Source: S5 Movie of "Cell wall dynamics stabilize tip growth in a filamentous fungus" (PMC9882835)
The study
The authors map cell wall thickness around live hyphae of the filamentous fungus Aspergillus nidulans, together with secretory vesicles, and test how wall building and wall expansion are related when growth, turgor pressure or vesicle traffic is changed.

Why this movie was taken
It is one of the perturbation experiments. A growing hypha is rinsed with medium containing 0.2 M sorbitol to lower turgor; frames carry the label "+ sorbitol" after the change. Grey/white signal is mCherry-RAB11, marking post-Golgi exocytic vesicles. Coloured circles along the cell outline are not a dye: they show computed local wall thickness h, from 0 nm (dark blue) to 200 nm (dark red), taken from the distance between a plasma membrane label and a fluorescent lectin on the outer wall surface. Single panel, confocal mid-plane. The printed clock runs from -9 to 17 min over 14 frames, about 2 min apart if evenly spaced; sorbitol is added at time 0. The scale bar has no printed length (2 µm in the related figure; not confirmed for the movie).

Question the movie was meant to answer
What happens to hyphal growth, the vesicle signal and wall thickness, if anything, when turgor is lowered?

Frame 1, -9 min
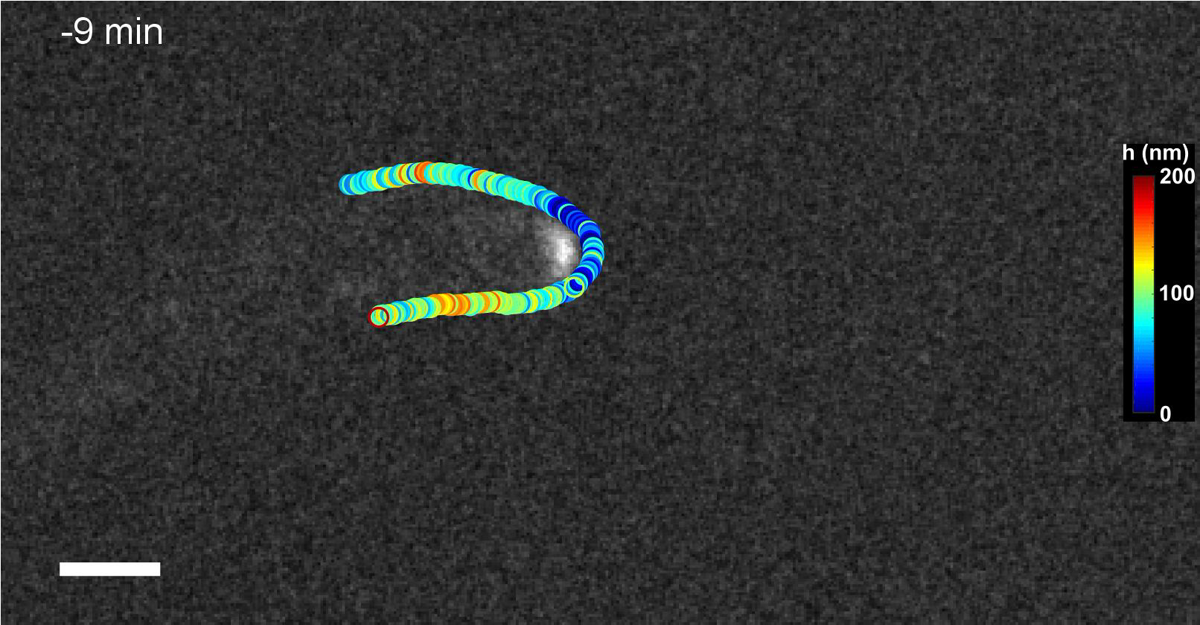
This *Aspergillus nidulans* hypha is organised for tip growth, with its RAB11 exocytic vesicles gathered in a compact cluster just behind the apex and only a faint haze further back. In such hyphae, motors carry post-Golgi vesicles along the cytoskeleton to the tip, where fusion adds membrane and delivers wall-building enzymes and wall material. Turgor meanwhile stretches the young, deformable wall, thinning it as new material is added. Wall thickness at the tip therefore reflects a balance between assembly and expansion.

That balance is visible as a gradient. The wall over the dome, facing the vesicles, is thinnest, mostly below about 60 nm, and it rises to roughly 80–150 nm along the flanks, where older wall has probably had time to accumulate material and stiffen. The two flanks differ somewhat, but neighbouring values scatter enough that single points, especially those near zero, should not be taken literally.

Sorbitol, still nine minutes away, will reduce the osmotic drive for water entry and so the force stretching the wall. If secretion continued unchanged while expansion slowed, the apex should thicken; if secretion falls with expansion, thickness could hold. One frame cannot show elongation, but this polarity suggests active growth.

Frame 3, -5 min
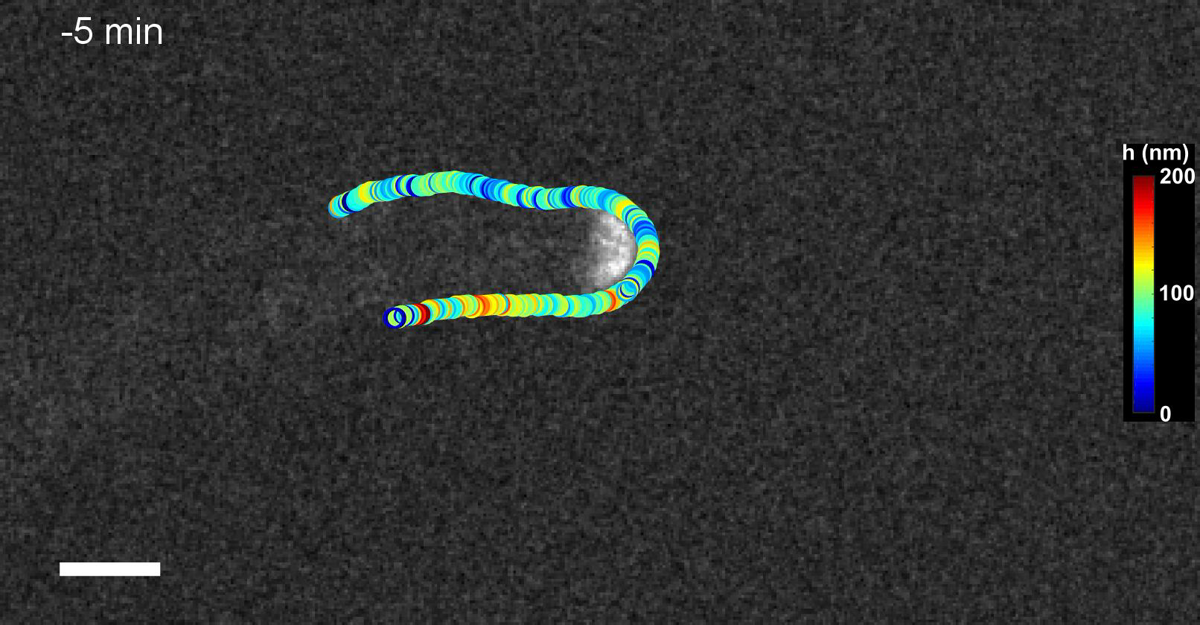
The hypha is growing at its tip before any osmotic change: the apex advances by roughly half a scale bar in four minutes (about 0.3 µm/min if the bar is 2 µm), at a similar pace in both halves of the interval. This confirms the active growth inferred earlier.

The RAB11 vesicle pool travels with the apex, so supply is keeping up with extension. It also broadens from a compact spot into a brighter crescent lining the dome, as the tapered tip becomes blunter. Wider vesicle delivery probably spreads wall insertion and yielding over more of the apex, although a small focus shift could contribute to both changes.

Meanwhile the apical wall reads thicker, with mostly very low values giving way to a mixture around 50–110 nm, so the tip-to-flank gradient is less clear than first described. Assembly may briefly have outpaced stretching, but the scatter is large. With normal turgor still present, this variation is the baseline against which sorbitol must be judged.

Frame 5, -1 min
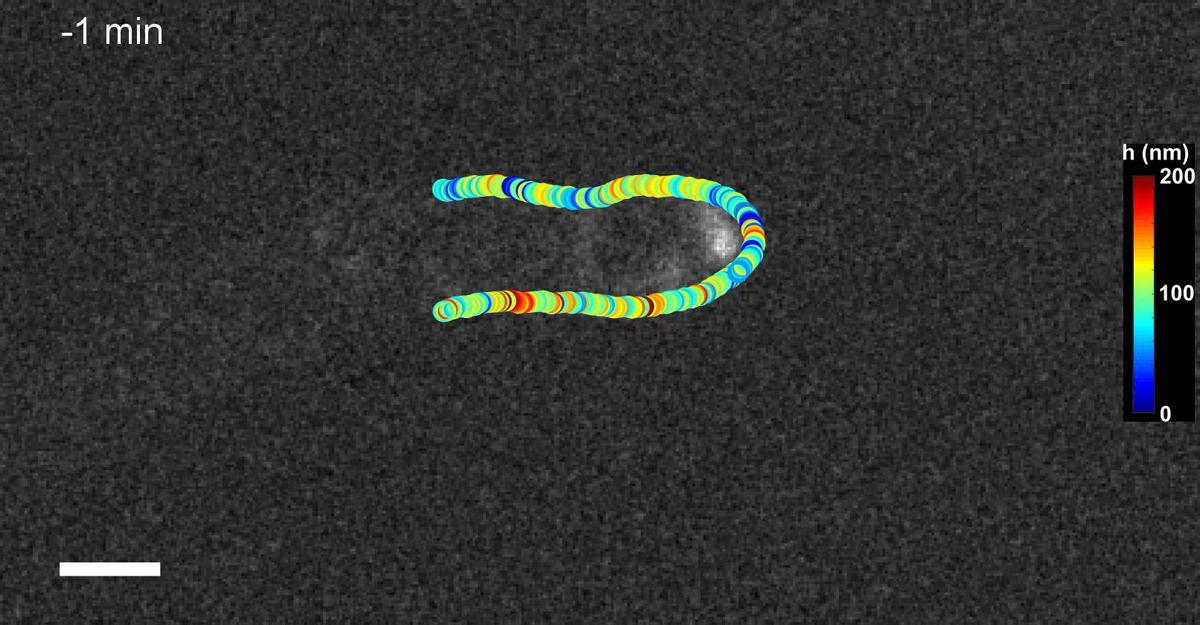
The hypha keeps extending vigorously just before the osmotic change, although part of its advance is the whole cell sliding forward. The apex moves about one scale bar in four minutes, while the notch behind it also moves forward by roughly 0.3 bar. True extension is therefore about 0.5–0.75 bar (0.25–0.4 µm/min if the bar is 2 µm), so clear acceleration over the earlier pace is not established.

The RAB11 pool stays with the tip but contracts from a crescent to a compact focus. By -1 min its peak is about a quarter dimmer, yet the signal averaged over the tip is only back to its -9 min level. This is ordinary fluctuation in a growing tip rather than a loss of supply. The apex tapers ahead of a broad shoulder, consistent with insertion having narrowed after the wider delivery seen earlier.

The shoulder wall, laid down recently near the apex, reads roughly 90–140 nm, while the very front averages near 80 nm and about a fifth of dome readings stay below 60 nm. This noisy gradient favours thickening as wall leaves the expanding tip. The dome as a whole averages about 80–100 nm, so the rise seen by -5 min has largely persisted, and the pre-sorbitol baseline spans some 50–100 nm.

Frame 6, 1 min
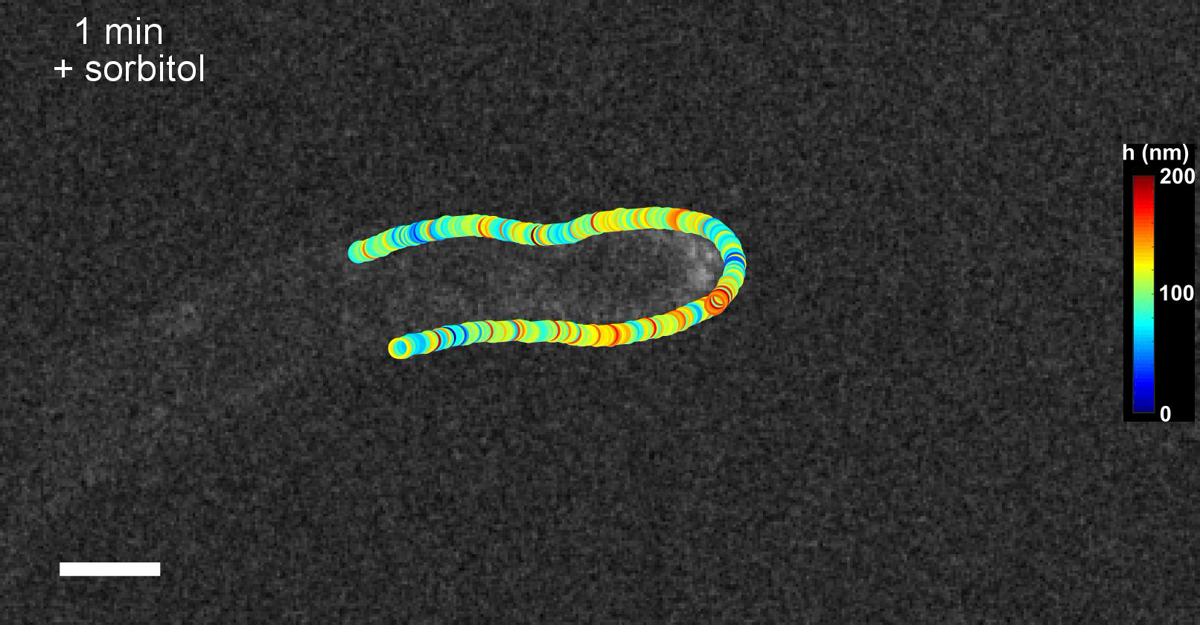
The hypha has probably lost turgor: by one minute after sorbitol it is about 7% narrower at the notch and the shoulder alike. This is the recoil expected when water leaves and a stretched wall relaxes. A shift of the imaged plane could narrow the outline too, and the shoulder-to-notch region had already varied by a few percent before sorbitol, so elastic shrinkage is likely rather than proven.

The rinse also moved the cell. The apex sits further back and the body behind it bends, but the notch retreated more than the apex did. The apex-to-notch distance is about a tenth of a bar longer despite the shrinkage, so some extension continued within this interval, perhaps before the sorbitol arrived.

The RAB11 pool remains apical but falls sharply: its peak drops by about 40% in two minutes, to well below every pre-sorbitol frame, and it becomes diffuse.

The dome wall now averages about 108 nm, up from about 83 nm, and readings below 60 nm almost vanish, while the flanks hold near 105 nm. Relaxation of the stretched tip wall would contribute a small part of this; assembly briefly outpacing stretching, or a change of focus, could supply the rest.

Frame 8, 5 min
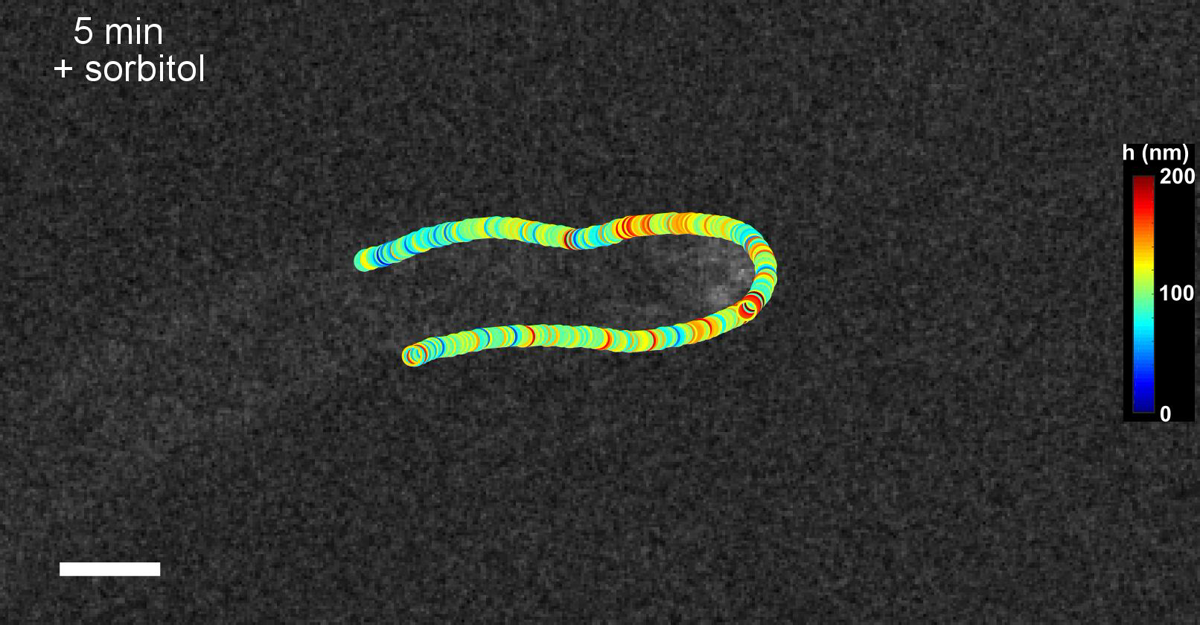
Under lowered turgor, the hypha has almost stopped extending at its tip. Its apex moves forward by about a third of a scale bar in four minutes, but the notch moves nearly as far, so true extension is only about 0.03–0.05 bar. At the pre-sorbitol pace it would have gained at least half a bar. The cell is mostly being displaced, perhaps settling after the rinse. Its width holds steady at the reduced value, so the shrinkage was over by 1 min and has not begun to reverse.

Exocytic vesicles still mark the tip, but their RAB11 pool is weak and diffuse at 3 min, then breaks into faint patches further behind the dome. Polarity therefore outlasts extension, and the pool does not pile up at the apex.

The dome wall stays modestly thicker, averaging about 107–114 nm with most readings near 90–125 nm; only a small spot at the front reads very thin at 3 min. The gain is fixed at some 25–30 nm rather than climbing. If assembly had continued at its former rate without stretching, the dome should gain roughly 25 nm every minute, judging from the earlier growth speed, tip radius and thickness. Wall delivery has therefore probably fallen steeply too.

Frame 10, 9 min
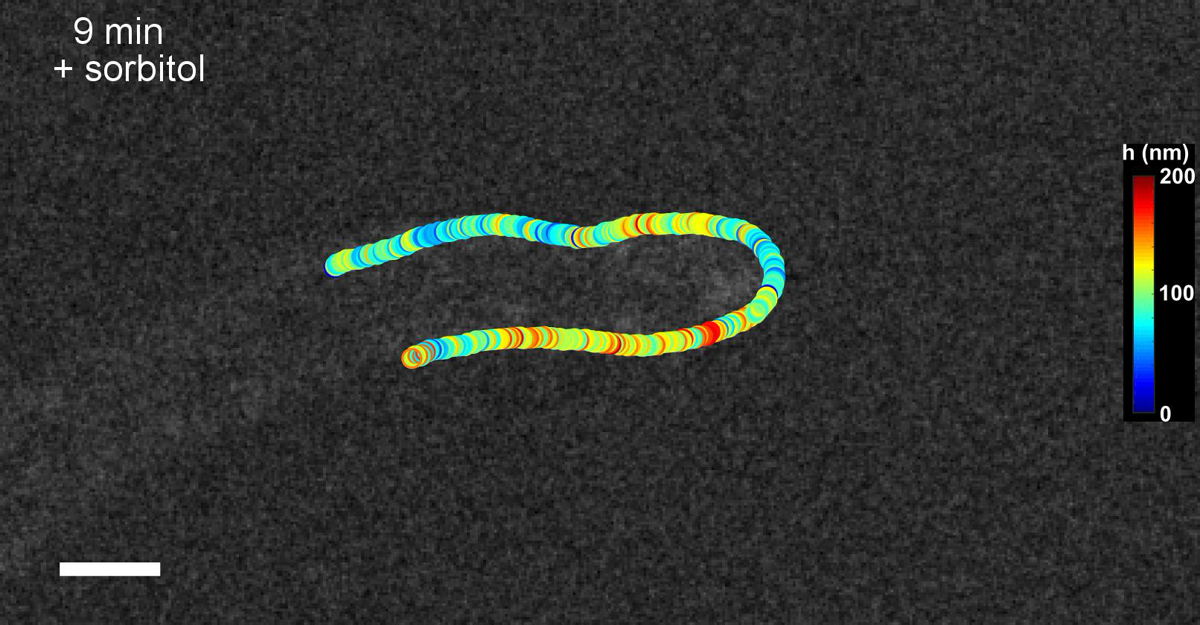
The hypha is re-inflating under sorbitol while its tip remains stalled. Its width, steady until 5 min, grows by about 3% by 7 min and nearly 6% by 9 min, recovering most of what was lost at the rinse. Water re-entry as turgor is restored is the likeliest cause, since it would stretch the wall elastically along the whole outlined cell, though a refocus could add to it. The apex gains less than a tenth of a bar relative to the notch, and swelling can account for most of that, so there is no clear sign of renewed tip growth.

The exocytic vesicle pool is at its lowest: RAB11 is almost lost at 7 min and is only a faint subapical patch at 9 min, less than half the -1 min level. Restored width has not yet brought vesicles back, so supply lags the physical recovery.

The dome averages about 111 nm at 7 min, thinner only at its front, then eases to about 90 nm at 9 min, while the shoulder stays near 120 nm. Undiminished assembly should have thickened the stalled dome progressively, so this strengthens the case that delivery fell along with expansion.

Behind the tip, one flank reads thinner and the other thicker, a pairing more likely from slight misalignment of the two labels than remodelling. Such an offset could also bias the apex.

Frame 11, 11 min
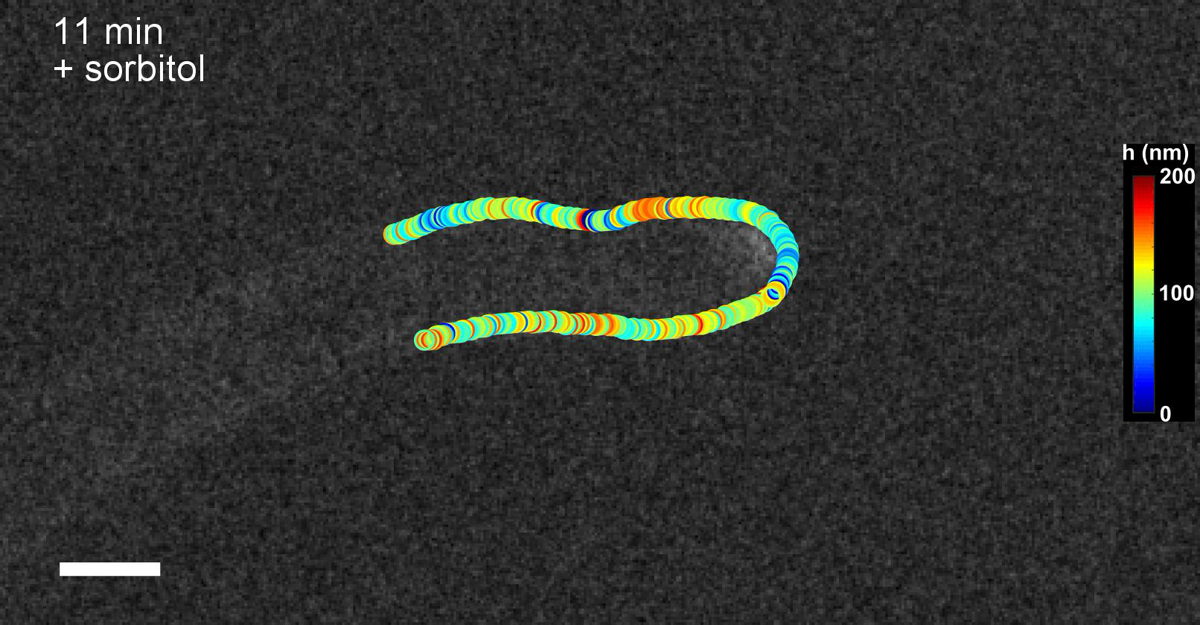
The hypha has regained almost its full pre-sorbitol width, while its tip still shows no measurable extension. The notch and shoulder are within about 1% of their -1 min diameters, so elastic stretch, and by inference turgor, has largely been restored. If so, the continuing stall is no longer explained simply by lack of pressure.

A few exocytic vesicles are returning to the tip. RAB11 signal, a faint subapical patch at 9 min, now lies against the dome and toward the notched side. Its peak is somewhat brighter but remains less than half the pre-sorbitol value, and the pool averaged over the tip has barely changed. This could be the start of re-established delivery, or a small redistribution of vesicles already present; the signal does not distinguish them.

Apex and notch move together by about a fifth of a scale bar, so this is displacement of the whole cell.

The front of the dome reads mostly 60–85 nm and the dome as a whole stays near 90 nm, below much of the shoulder at 100–150 nm. The few returning vesicles have not produced detectable thickening. The very thick patch on the shoulder opposite the notch has vanished and the flank asymmetry has eased, supporting measurement error there over remodelling.

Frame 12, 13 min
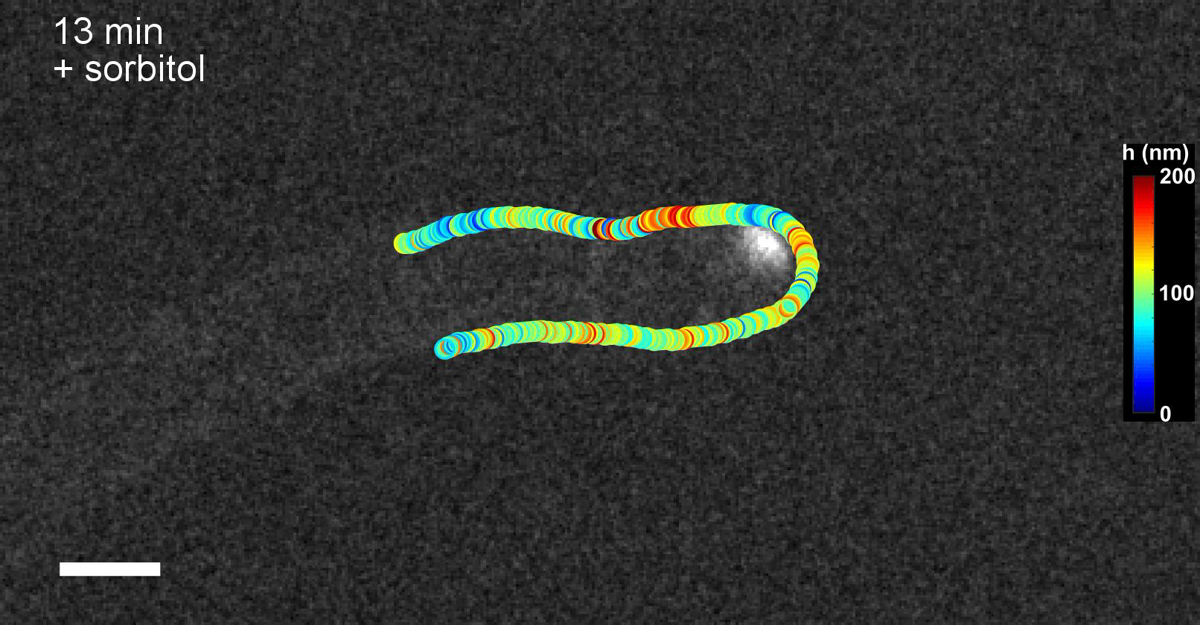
The hypha has rebuilt a compact pool of exocytic vesicles at its tip, and the dome is just beginning to bulge beside it. The RAB11 signal, a weak haze at 11 min, is now a bright focus beneath the dome on the notched flank's side, about as bright as before sorbitol. Width changed by only about 1% in this interval, so refocusing is a poor explanation; renewed delivery to the tip, perhaps with slower fusion, is likelier. Return to full brightness also shows that bleaching did not cause the earlier loss.

Apex and notch both advance by about a fifth of a scale bar, so most of this is displacement. Once that is removed, the dome on the focus side stands out by roughly 0.06–0.08 bar, more than in the stalled intervals but still slight. Its off-axis position hints that growth is restarting toward that side.

The front of the dome now reads about 100–135 nm, up from 60–85 nm, while the wall beside the focus stays thinner, in places 50–80 nm. Resumed insertion before full stretching could thicken the dome, but one noisy frame cannot establish this. A thick patch persists on the notched shoulder, in the same place as at 11 min.

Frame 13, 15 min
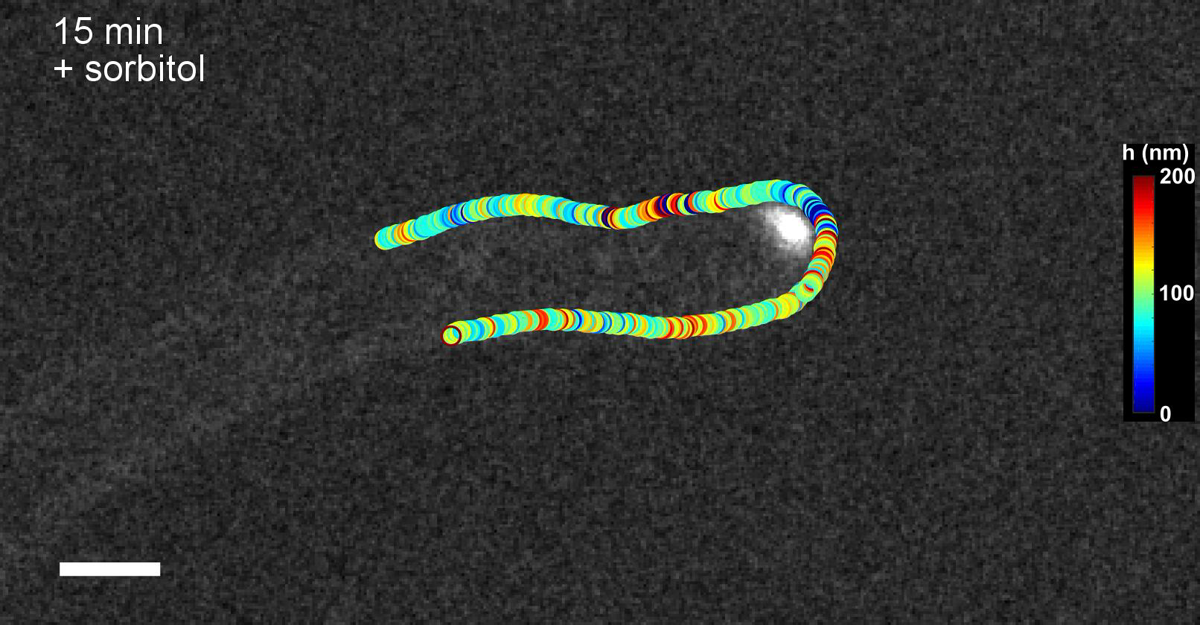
The hypha is clearly extending again under sorbitol, toward the side where its vesicles gathered. Relative to the cell behind it, the apex gains about 0.16–0.2 scale bar in two minutes, more than half the pre-sorbitol pace. The outline behind the tip overlays the previous one with hardly any rotation, so the dome's swing toward the notched flank is new growth and not tilting of the cell.

The RAB11 pool is slightly brighter and stays compact against that side of the dome. A second consecutive frame at this level supports renewed vesicle delivery over a focus change.

Wall beside the focus now reads thinnest, often below 60 nm, while the rest of the dome stays mixed around 80–160 nm. Such very low readings, scarce during the stall, return as extension does. Local stretching where new material arrives would explain this, and it argues against general apical thickening.

Width at the notch is steady at its pre-sorbitol value, so the pressure-driven stretch had been restored before extension became obvious. The thick patch on the notched shoulder now mixes near-zero and maximal readings, pointing to measurement error there.

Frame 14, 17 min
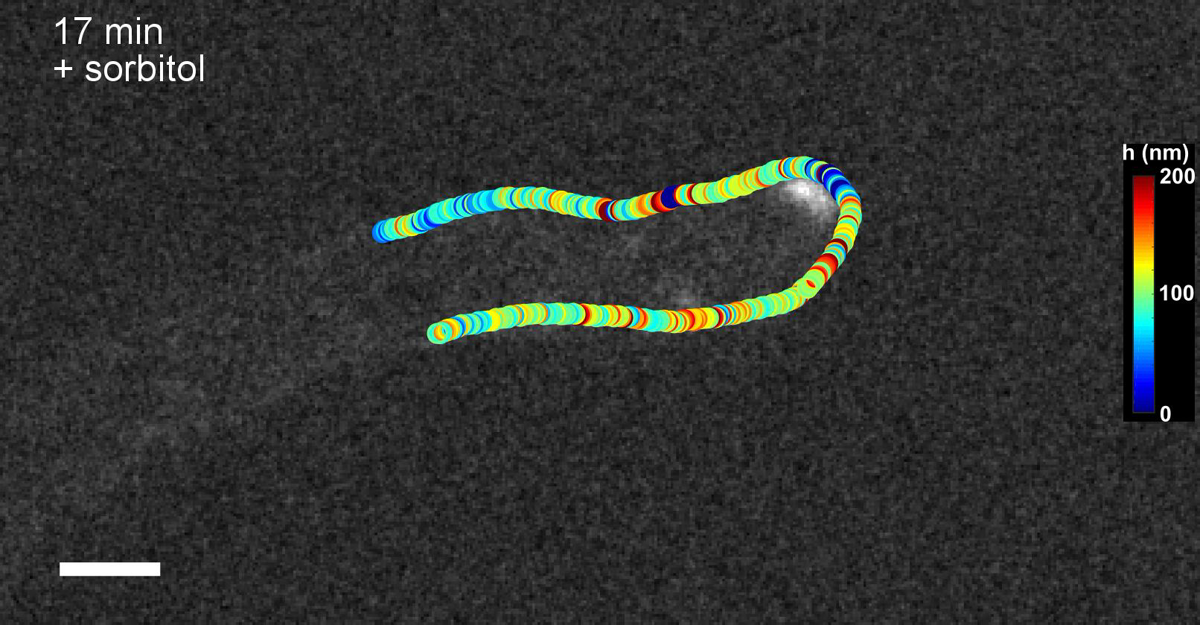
The hypha has resumed tip growth under sorbitol, now bending toward the side where its vesicles regrouped. The apex advances about 0.25–0.3 scale bar in two minutes relative to the notch, within the pre-sorbitol range. The opposite side of the dome hardly moves, so this is asymmetric extension and confirms the restart at 15 min.

The RAB11 pool dims by about a third and spreads into a crescent against the advancing wall. Faster fusion could be drawing it down as growth accelerates, though focus could also contribute.

The wall facing the vesicles remains thinnest, with many readings below 50 nm, while the slower side reads mostly 90–170 nm. Local stretching probably offsets the new material there, although near-zero values are unreliable.

Overall, the cell shrank by about 7%, growth stalled and the vesicle pool fell, with only a modest apical thickening that did not build up. Width, then vesicles, then extension recovered, consistent with assembly tracking expansion. *A. nidulans* switches on glycerol-metabolism genes under strong osmotic stress (PMC11051529), and yeast recovers volume by accumulating such solutes (PMC3677637). Whether glycerol or faster ion uptake refilled this cell within about ten minutes is a guess.

